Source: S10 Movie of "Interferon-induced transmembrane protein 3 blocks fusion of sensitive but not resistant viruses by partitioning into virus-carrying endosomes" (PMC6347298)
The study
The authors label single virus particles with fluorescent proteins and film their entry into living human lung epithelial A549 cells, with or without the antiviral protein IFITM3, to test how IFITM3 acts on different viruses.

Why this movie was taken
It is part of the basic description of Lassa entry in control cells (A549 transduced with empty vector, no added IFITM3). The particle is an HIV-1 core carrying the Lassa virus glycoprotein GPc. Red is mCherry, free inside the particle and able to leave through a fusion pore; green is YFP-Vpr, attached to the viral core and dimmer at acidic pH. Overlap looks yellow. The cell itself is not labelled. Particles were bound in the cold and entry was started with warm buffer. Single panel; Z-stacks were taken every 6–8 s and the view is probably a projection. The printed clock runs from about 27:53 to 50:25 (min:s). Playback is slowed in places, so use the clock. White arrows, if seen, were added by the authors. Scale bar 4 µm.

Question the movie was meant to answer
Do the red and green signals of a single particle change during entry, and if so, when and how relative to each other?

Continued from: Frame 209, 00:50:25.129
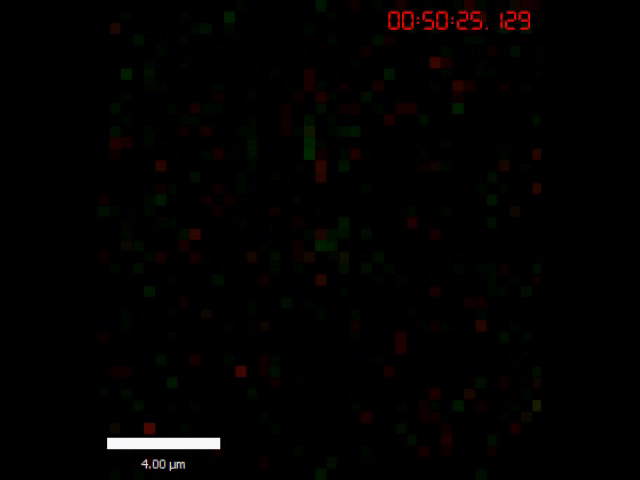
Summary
Lassa GPc carries an HIV-1 core into the A549 cell by fusing the viral envelope with a cell membrane, probably that of an acidic endosome. At 27:53 the virion is intact, with both markers bright. Its compartment jumps about 2.5 µm in one 8 s interval by 28:25, probably by motor transport, then mostly pauses or creeps. YFP-Vpr weakens gradually from about 29:30, reaches roughly half by about 31:00 and levels off near a fifth by 32:57, while mCherry stays concentrated at a constant level: protons have probably entered the virion, but protein has not left it. This plateau lasts about eleven minutes, with flicker but no lasting mCherry loss. Between 44:17 and 44:25 mCherry is almost entirely lost and YFP-Vpr returns to at least its starting brightness, as expected when a fusion pore connects the interior to neutral cytosol and enlarges. The core holds its YFP-Vpr for about a minute, then loses it steadily and is barely distinguishable at 50:25. The endosome and the pore itself are inferred, not labelled.

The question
Yes, both signals change, in two separate phases. YFP-Vpr dims first, over about three and a half minutes and without mCherry loss; compare 28:57 with 33:45. About 11 minutes after it levels off, and about 15 after dimming began, mCherry disappears as YFP-Vpr recovers, between 44:17 and 44:25, and mCherry stays absent through 50:25. For this particle the movie answers clearly. Reversibility makes acidification followed by fusion the best reading, because bleaching or core loss would not restore YFP-Vpr. In the study's influenza particle, in the same kind of control cell, YFP-Vpr dims little before mCherry is lost, so the dimming is not simply a cost of imaging. The movie answers only partly on fine timing: 8 s sampling cannot show whether neutralization precedes mCherry escape, the start of a gradual decline is hard to fix while the signal is saturated, and noise or saturation could hide a small or transient earlier pore. One particle cannot show what is typical, although the study's Lassa particle in IFITM3-expressing cells goes through the same sequence.

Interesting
1. The virion apparently stays acidic for about eleven minutes before a large pore opens. GPc may be waiting for LAMP1, lower pH or a suitable endosome. The delay is clear for this particle, its cause a guess here; in chicken cells human LAMP1 shortens the average lag from about 18 to 8 minutes [PMC9410554]. Label LAMP1 and Rab7, calibrate endosomal pH, and compare many particles with LAMP1-deficient A549 cells.

2. The envelope seems to admit protons while retaining mCherry, and later work describes permeabilization of the viral membrane before Lassa GPc-mediated fusion [PMC9410554]. Here the dimming takes minutes, whereas in the Lassa particle in IFITM3-expressing cells it takes only about 15 s. A slow leak or a slowly acidifying endosome could explain the difference; with one particle each, this is a guess. Compare fusion-defective GPc and other glycoproteins under the same endosomal acidification, with a separate endosomal pH probe, and block acidification with bafilomycin.

3. YFP-Vpr fades within about one to six minutes after fusion, having survived longer imaging before. Vpr shedding is the most likely cause and is known from other HIV-1 work, where it is independent of capsid stability and probably precedes uncoating [PMC4625717]; focus loss may contribute. Near the end two dim YFP-Vpr spots are present, so either a second particle is nearby or some Vpr separated from the core. Add a capsid label, track in 3D, and look for Vpr arriving in the nucleus.

